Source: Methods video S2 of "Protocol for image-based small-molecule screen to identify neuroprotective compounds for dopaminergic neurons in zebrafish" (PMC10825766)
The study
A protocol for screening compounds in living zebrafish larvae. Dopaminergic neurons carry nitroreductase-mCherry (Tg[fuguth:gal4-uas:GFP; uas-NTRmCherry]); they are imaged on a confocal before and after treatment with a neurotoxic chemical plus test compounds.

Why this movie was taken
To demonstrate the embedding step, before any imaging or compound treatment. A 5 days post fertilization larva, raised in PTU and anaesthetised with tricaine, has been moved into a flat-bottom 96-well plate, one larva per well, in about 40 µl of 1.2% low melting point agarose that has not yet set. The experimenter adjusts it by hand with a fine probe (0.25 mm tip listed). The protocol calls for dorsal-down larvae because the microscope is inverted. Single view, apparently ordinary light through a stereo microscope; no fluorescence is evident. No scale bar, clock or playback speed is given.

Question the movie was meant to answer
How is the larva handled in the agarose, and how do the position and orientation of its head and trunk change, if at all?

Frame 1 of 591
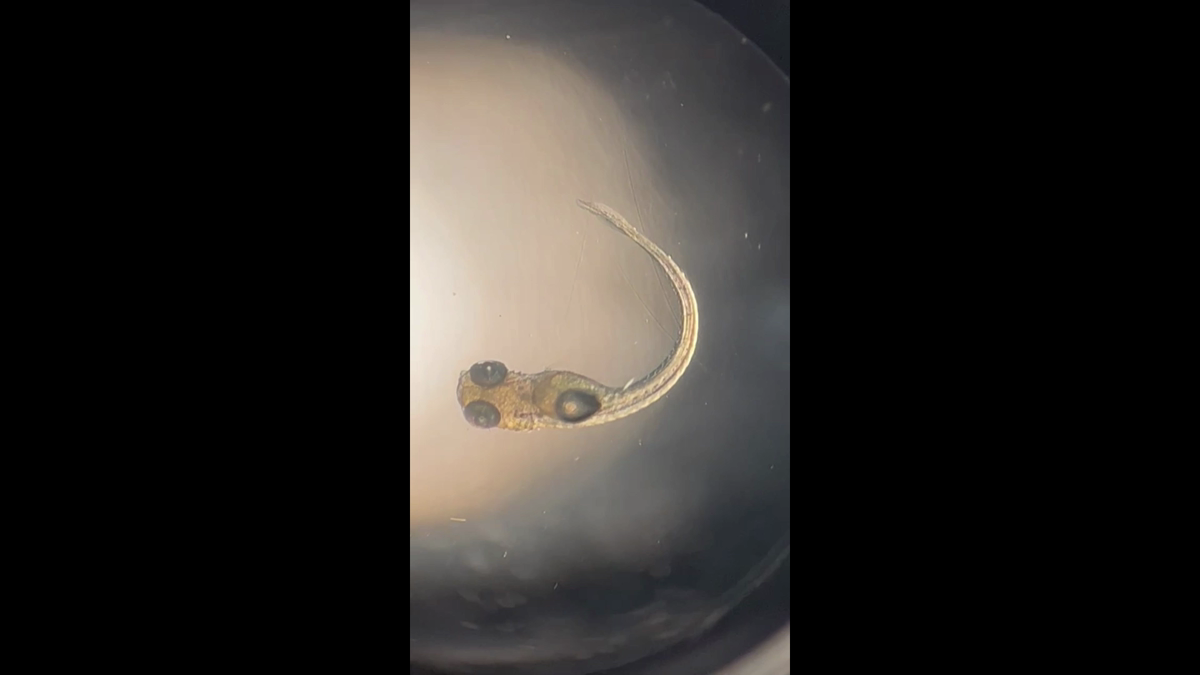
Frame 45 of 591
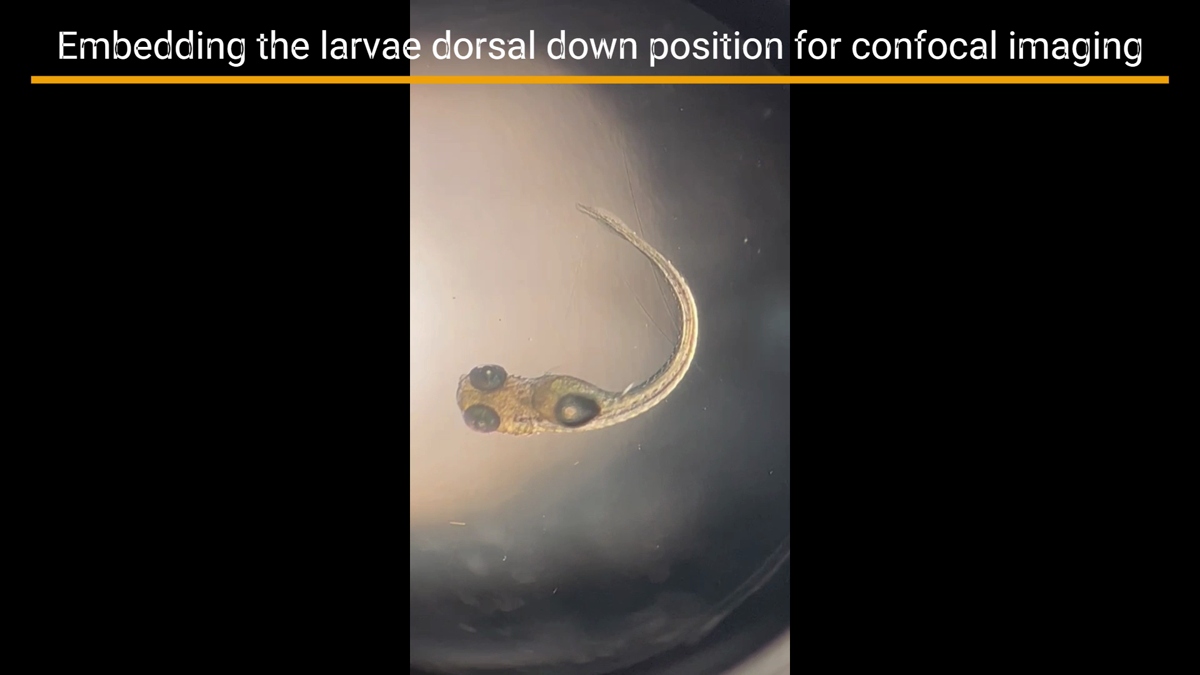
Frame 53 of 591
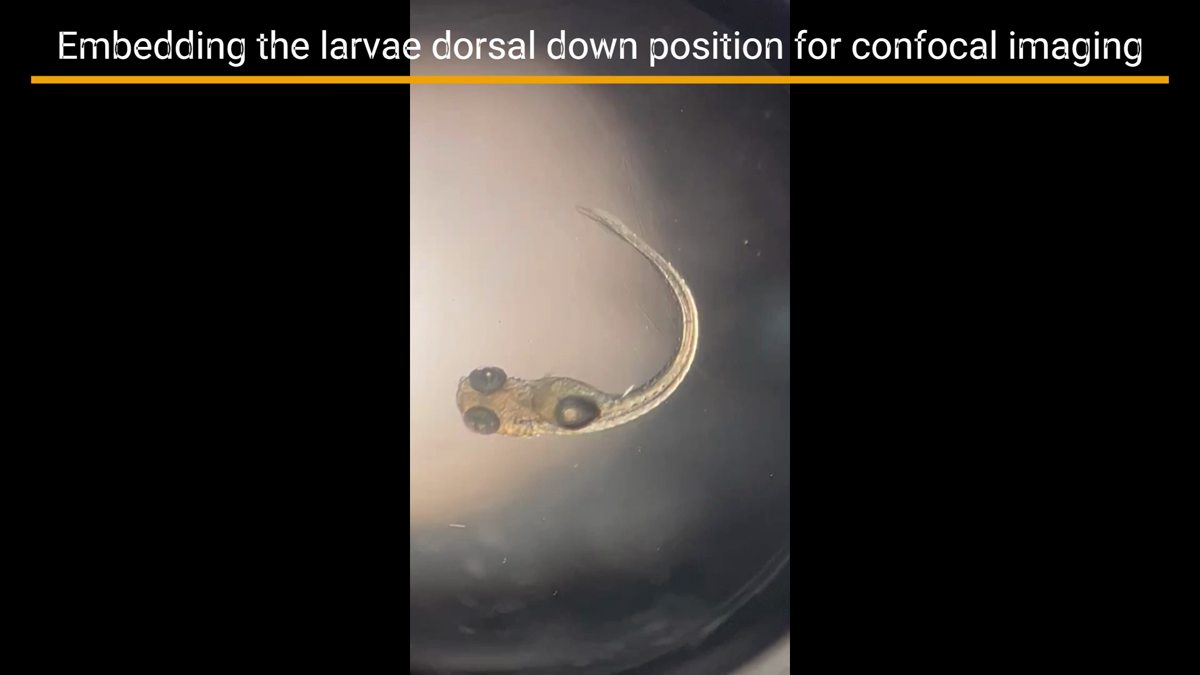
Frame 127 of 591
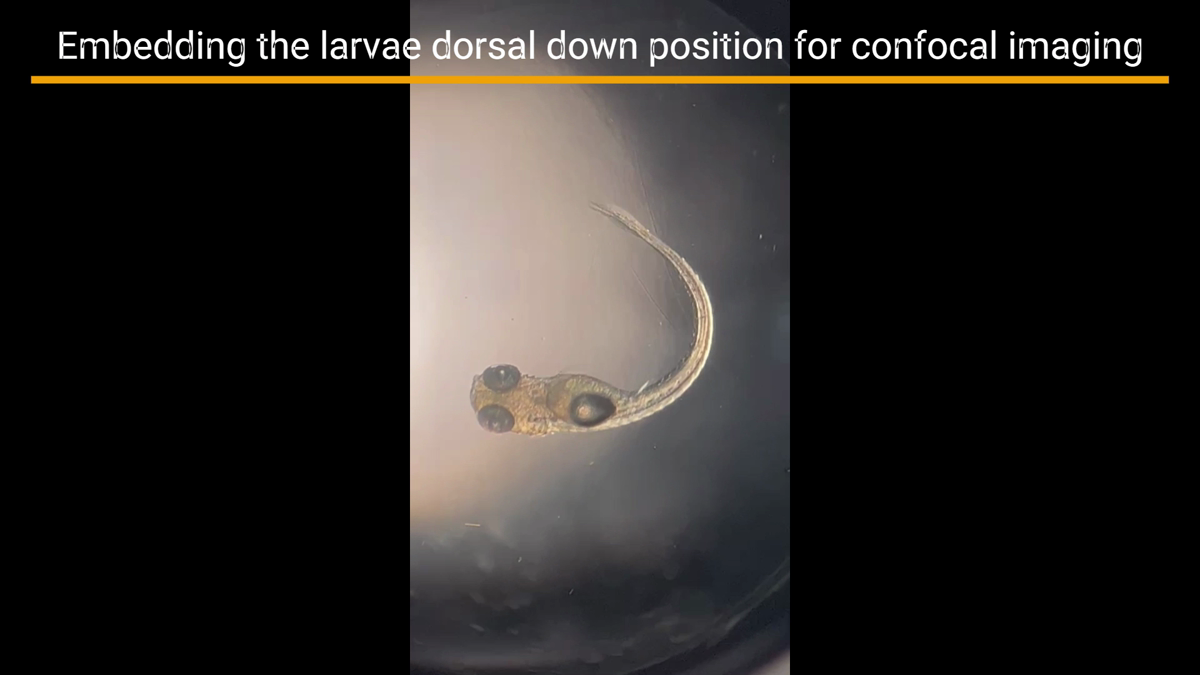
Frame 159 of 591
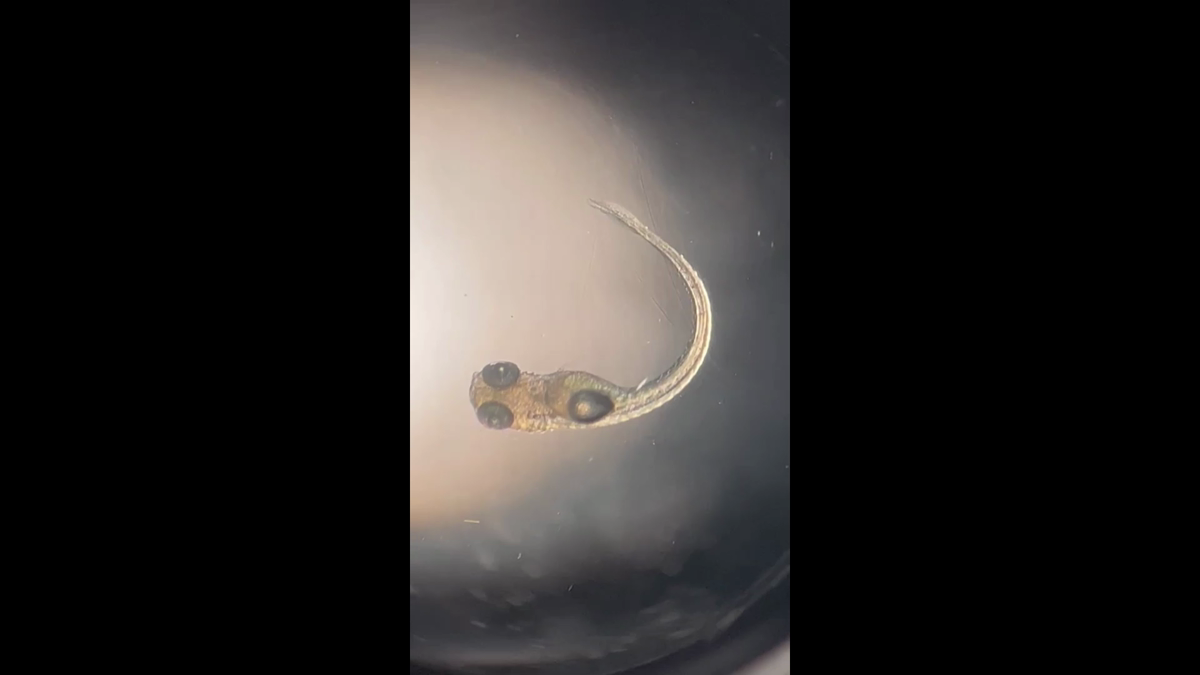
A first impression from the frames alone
The larva is never visibly inverted, so the surface facing the camera is probably the same at the start and end. Both eyes flank the head in every sampled frame where the head is visible. No frame shows a side-on head with one eye hidden behind the other. The gut moves from the inside to the outside of the curve, but it passes through a near-symmetrical pose, which is a modest roll about level and not a half turn. The handling therefore looks like levelling of whichever surface already faced up. Either the larva was already roughly dorsal down when filming began, or it never reached that pose. The notes leave dorsal down unconfirmed but do not draw this narrower conclusion, which reduces the problem to identifying the dorsoventral surface once.

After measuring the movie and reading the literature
Fish larva is tilted, not flipped, during mounting
In this one mounting demonstration the probe rolls a 5-day-old zebrafish larva partway about its long axis, so that its gut moves from one side of the view to the other, but never turns it over; the film does not settle whether its back or its belly faces the camera.

To image the brain from below, a zebrafish larva has to lie on its back in the well. This movie demonstrates that step on one larva. Two questions follow: is it turned over on camera, and which side ends up facing the lens? The first can be answered. The second cannot: there is no view from below, and no landmark that is surely dorsal or ventral could be resolved.

It is not turned over. A larva passing through a half turn must at some moment be side-on, with one eye over the other. In 535 of 591 frames both eyes could be measured, and they are always 34.9-45.3 px apart. The remaining 56 frames, mostly with the probe against the head, were inspected by eye; 54 show two eyes flanking the head. Two single frames, 280 and 331, are blurred, with the same pose on either side. No side-on larva exists here to test the detector, which is why those frames were inspected. Constant eye length rules out zoom.

The larva does roll. The gut lies on the inner side of the curved body at first, is hidden midway, and emerges on the outer side. Eye separation rises from 37 to about 44 px, and the wider eye swaps sides. The two swaps are not simultaneous: the eyes have swapped by frame 280, the gut only about frame 393. Head and trunk therefore twist against each other, and the angle I infer for the head, about 50-65 degrees in total, does not describe the trunk. 'Levelling' is only partly right, because the trunk goes past the centred pose. The eye-area ratio is 0.77 before and 0.79 after, but it does not follow eye separation, so it says little about the final tilt.

The probe covers the larva, so the camera looks from above, and 'dorsal down' would mean belly to camera. A veiled bladder when the gut is centred suits this; glints in the gut-side eye suit the opposite; bladder-rim darkness did not decide. Leaning on the caption, I put belly-to-camera at about 70%.

The embedding passages state the aim but no pose or check, and none of the seven figures resolves the surface. The other movie cannot test it. Tilt in agarose mounting is already known and scored by eye symmetry, and slight tilt was counted in 16.7% of dorsally mounted embryos. The finding is real but ordinary: handling of one animal, with no biological process shown.

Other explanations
1) A half turn hidden by the probe, a cut or the two blurred frames. For: trunk covered in parts of 250-318. Against: head seen frame by frame. About 2%.
2) No roll, only zoom, focus or exposure. Against: constant eye length, gut changes side. About 1%.
3) Twist between head and trunk. For: the eye swap precedes the gut swap. Likely present in addition to the roll (about 80%); as the whole explanation unlikely (about 5%), because both head and trunk change.
4) Belly or back to camera. The camera is on the probe side, since the probe covers the larva, so 'dorsal down' means belly to camera. Belly: bladder looks veiled when the gut is centred and clear when it is aside; no trunk axis is seen crossing the bladder. Against these: rim darkness gave no clean separation (rim/background 0.42-0.50, and 0.48 with the gut aside). Back: the wider eye ends on the gut side and carries inset glints as if its pupil faced the camera. Against: a single projection allows both depth senses, and the other eye also shows a lens-like notch and glint. With the caption as prior: about 70% belly, 30% back.

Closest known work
PMC13148467 (opened, passages), the nearest: scores left-right eye-area similarity as a readout of mounting tilt in 71 larvae at 52 hpf, and says sideways head tilt is more likely with traditional agarose mounting. Same problem and measure; differs in moulds, age, and no filmed handling.
PMC4021294 (opened, passages): 96-well mounting; dorsal views 78.1% well oriented, 16.7% slightly tilted, 5.2% failed. Tilt known, not followed in time.
PMC10825766 (source; passages and all figures opened): the same movie, roll not measured.
PMC8457844, PMC8971663 (titles and openings only; not opened): screens for neuroprotective compounds in dopaminergic neurons.
Left as new: only the frame-by-frame check of this one larva.

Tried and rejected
Three early eye-segmentation runs failed and are not used. Bladder-rim darkness as a test of which tissue lies in front: no clean separation. Sharpened stacks did not securely resolve otoliths, jaw or heart. Eye-area ratio as a roll gauge: does not follow separation, so the earlier argument that symmetry peaked at 0.94 is withdrawn. Eye width cannot tell back from belly, since projection is depth-ambiguous. Separations of about 70 px were false pairings.

